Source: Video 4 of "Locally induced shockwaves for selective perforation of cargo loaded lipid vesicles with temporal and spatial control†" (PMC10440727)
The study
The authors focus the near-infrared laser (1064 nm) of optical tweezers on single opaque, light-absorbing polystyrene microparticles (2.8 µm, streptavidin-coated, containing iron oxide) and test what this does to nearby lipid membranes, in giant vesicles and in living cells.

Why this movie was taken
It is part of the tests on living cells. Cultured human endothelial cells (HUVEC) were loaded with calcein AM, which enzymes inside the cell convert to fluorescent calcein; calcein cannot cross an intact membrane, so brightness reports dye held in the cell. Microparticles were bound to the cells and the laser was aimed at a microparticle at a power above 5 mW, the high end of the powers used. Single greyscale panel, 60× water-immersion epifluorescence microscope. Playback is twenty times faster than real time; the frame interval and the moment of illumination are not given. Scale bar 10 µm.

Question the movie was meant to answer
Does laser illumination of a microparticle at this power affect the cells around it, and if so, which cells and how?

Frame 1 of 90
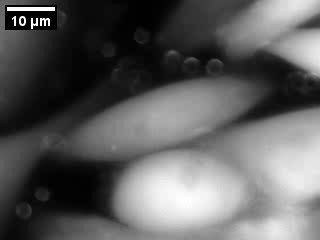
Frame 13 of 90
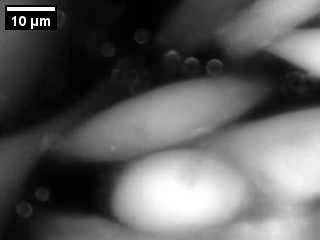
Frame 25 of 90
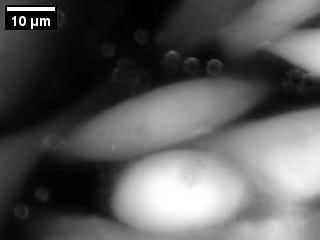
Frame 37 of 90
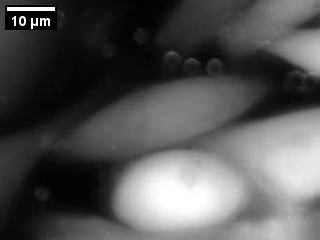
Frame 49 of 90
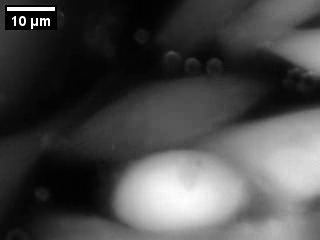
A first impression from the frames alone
A reversible disturbance, and possibly a small dark spot in the cluster, come just before lasting leakage. Seen: the cluster blurs and the nearby cytosol dims by about 8% in frame 30, then mostly recovers in frame 31. In the frame 31 close-up a small dark spot seems to sit within the cluster, and by frame 34 the cluster is absent. Inference: there may be two steps, a first sublethal bubble or heat pulse that the membrane survives and a second that breaches it. The dimming could be a bubble refracting light, thermal quenching of calcein, or focus displacement. If real, this frame pair marks the boundary between reversible and irreversible damage.

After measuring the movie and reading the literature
A brief local dimming precedes the cell's leak
In the one cell that leaks in this movie, the dye beside the laser-targeted beads dims for a single frame and almost fully recovers, and only afterwards do the beads vanish and dye start to escape; the cause of the brief dimming was not seen.

Does a brief, recoverable disturbance come before the dye loss? In the single leaking cell of this movie, yes, with corrections. What caused it is untested: there is no brightfield view, laser record or external dye, and no other movie shows a cell.

In frame 30 the cytosol beside the bead cluster darkens, and in frame 31 it brightens again. The change is about -8 then +8 grey levels, where no other frame-to-frame rise reaches 1; a blind scan picks frame 30 first. It is a patch about 12 um wide centred on the cluster, while neighbours stay sharp. Whole-cell signal is back on or slightly above trend in frame 31. The medium further out is flat until it brightens in frame 32, when dye is escaping. The far end of the cell leaves its bleaching trend at the same frame.

Several results limit this. Cytosol nearest the cluster stays about 1% low in frame 31, and medium close to the cell already reads slightly high. Onset fits in two nearer regions give earlier frames, 29.5 and 30.3, though these regions include the dimming or the moving edge. A 1% loss by frame 31 is therefore possible. The geometry does not recover: the cell edge moves towards the cluster from frame 30, by about 0.5 um at frame 32, and the cluster shifts in frame 31 and is gone in frame 32. The 'dark spot' is an existing gap in the cluster, shifted and squared off by a compression block.

Compression matters because frames 30 and 31 look interpolated and frame 31 borrows texture from frame 29. But frame 30 is darker than both neighbours, and 26 of 26 other interpolated frames tested follow the decay within 0.5 grey levels.

The best reading, inferred, is a short-lived bubble or displaced bead at the laser target, then detachment of the cluster with membrane. The paper says bubbles form by the bead above 5 mW and that a bead can rip off membrane. Its figure shows one laser mark and nothing between 0 and 12.6 s. No bubble outline is visible, and dimming of the medium is too weak to prove a shadow. Confined heating remains possible, as do two pulses.

The nearest work opened shows optothermal bubbles rupturing calcein-loaded cells, partially in one cycle. What is left as new is the order of events in one cell: a timing detail, not a general boundary between reversible and irreversible damage.

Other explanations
(1) Heat quenching of calcein, about 15%. Against: within the cell a 1/r profile fits worse than a Gaussian (rms 0.0050 against 0.0018 when an offset is allowed). But an exponential fits nearly as well (0.0025), so a confined or time-varying heat field is not excluded.
(2) Codec artefact, about 8%. Frames 30-31 behave like B-frames between P-frames 29 and 32 (three-frame rhythm; block copies; inferred, stream not available), and frame 31 borrows frame 29 texture. Against: copying cannot make frame 30 darker than both references; 26 of 26 B-frames tested in the decay lie within 0.5 grey of interpolation, while frames 30 and 31 deviate by -1.7 and +3.0. The dark spot is codec-shaped.
(3) Frames 30 and 31 swapped, about 4%. Edge position and bleaching of other cells are ordered as filed.
(4) Small reversible leak refilled from the rest of the cell, about 8%. Against: integrated signal returns and no plume appears in frame 30; a residual loss near 1% in frame 31 is allowed.
(5) Two separate laser pulses, the first survived, about 12% and able to coexist with the bubble account. The sequence permits it; the figure marks one trigger.

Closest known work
Nearest: PMC5766267 (opened by passages): optothermal bubbles rupture calcein-AM cells and spare neighbours; one cycle can lyse partially and repeated cycles complete it. Same bubble-then-dye-loss logic, but an absorbing substrate under pulsed laser; the passages read mention no recovering dimming before leakage. PMC10440727 (opened, source): bubble and membrane rip above 5 mW, without this timing. PMC6962462 (opened by passages): photoacoustic openings that reseal in calcein liposomes and release from cells; carbon nanoparticles. PMC8058710 (abstract opening only): single cavitation bubble on single cells, calcium readout. Left as new: only the order of events in one cell, a recovering dimming with edge movement one to two frames before the dye plume.

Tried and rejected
Frame swap: rejected by edge and bleaching order. Whole-field defocus: rejected by neighbour sharpness. Pure codec copy: rejected for frame 30, unlikely for 31. My own earlier claim of a shadow covering the background equally: withdrawn after excluding the cluster box. My earlier tenfold rejection of 1/r heat: weakened once an offset was allowed. Patch phase-correlation read near zero even where the cluster had vanished, so it failed its own control and was discarded. Frame interval not established; about 0.66 s (30 fps at 20x) would fit the figure's times but is a guess.

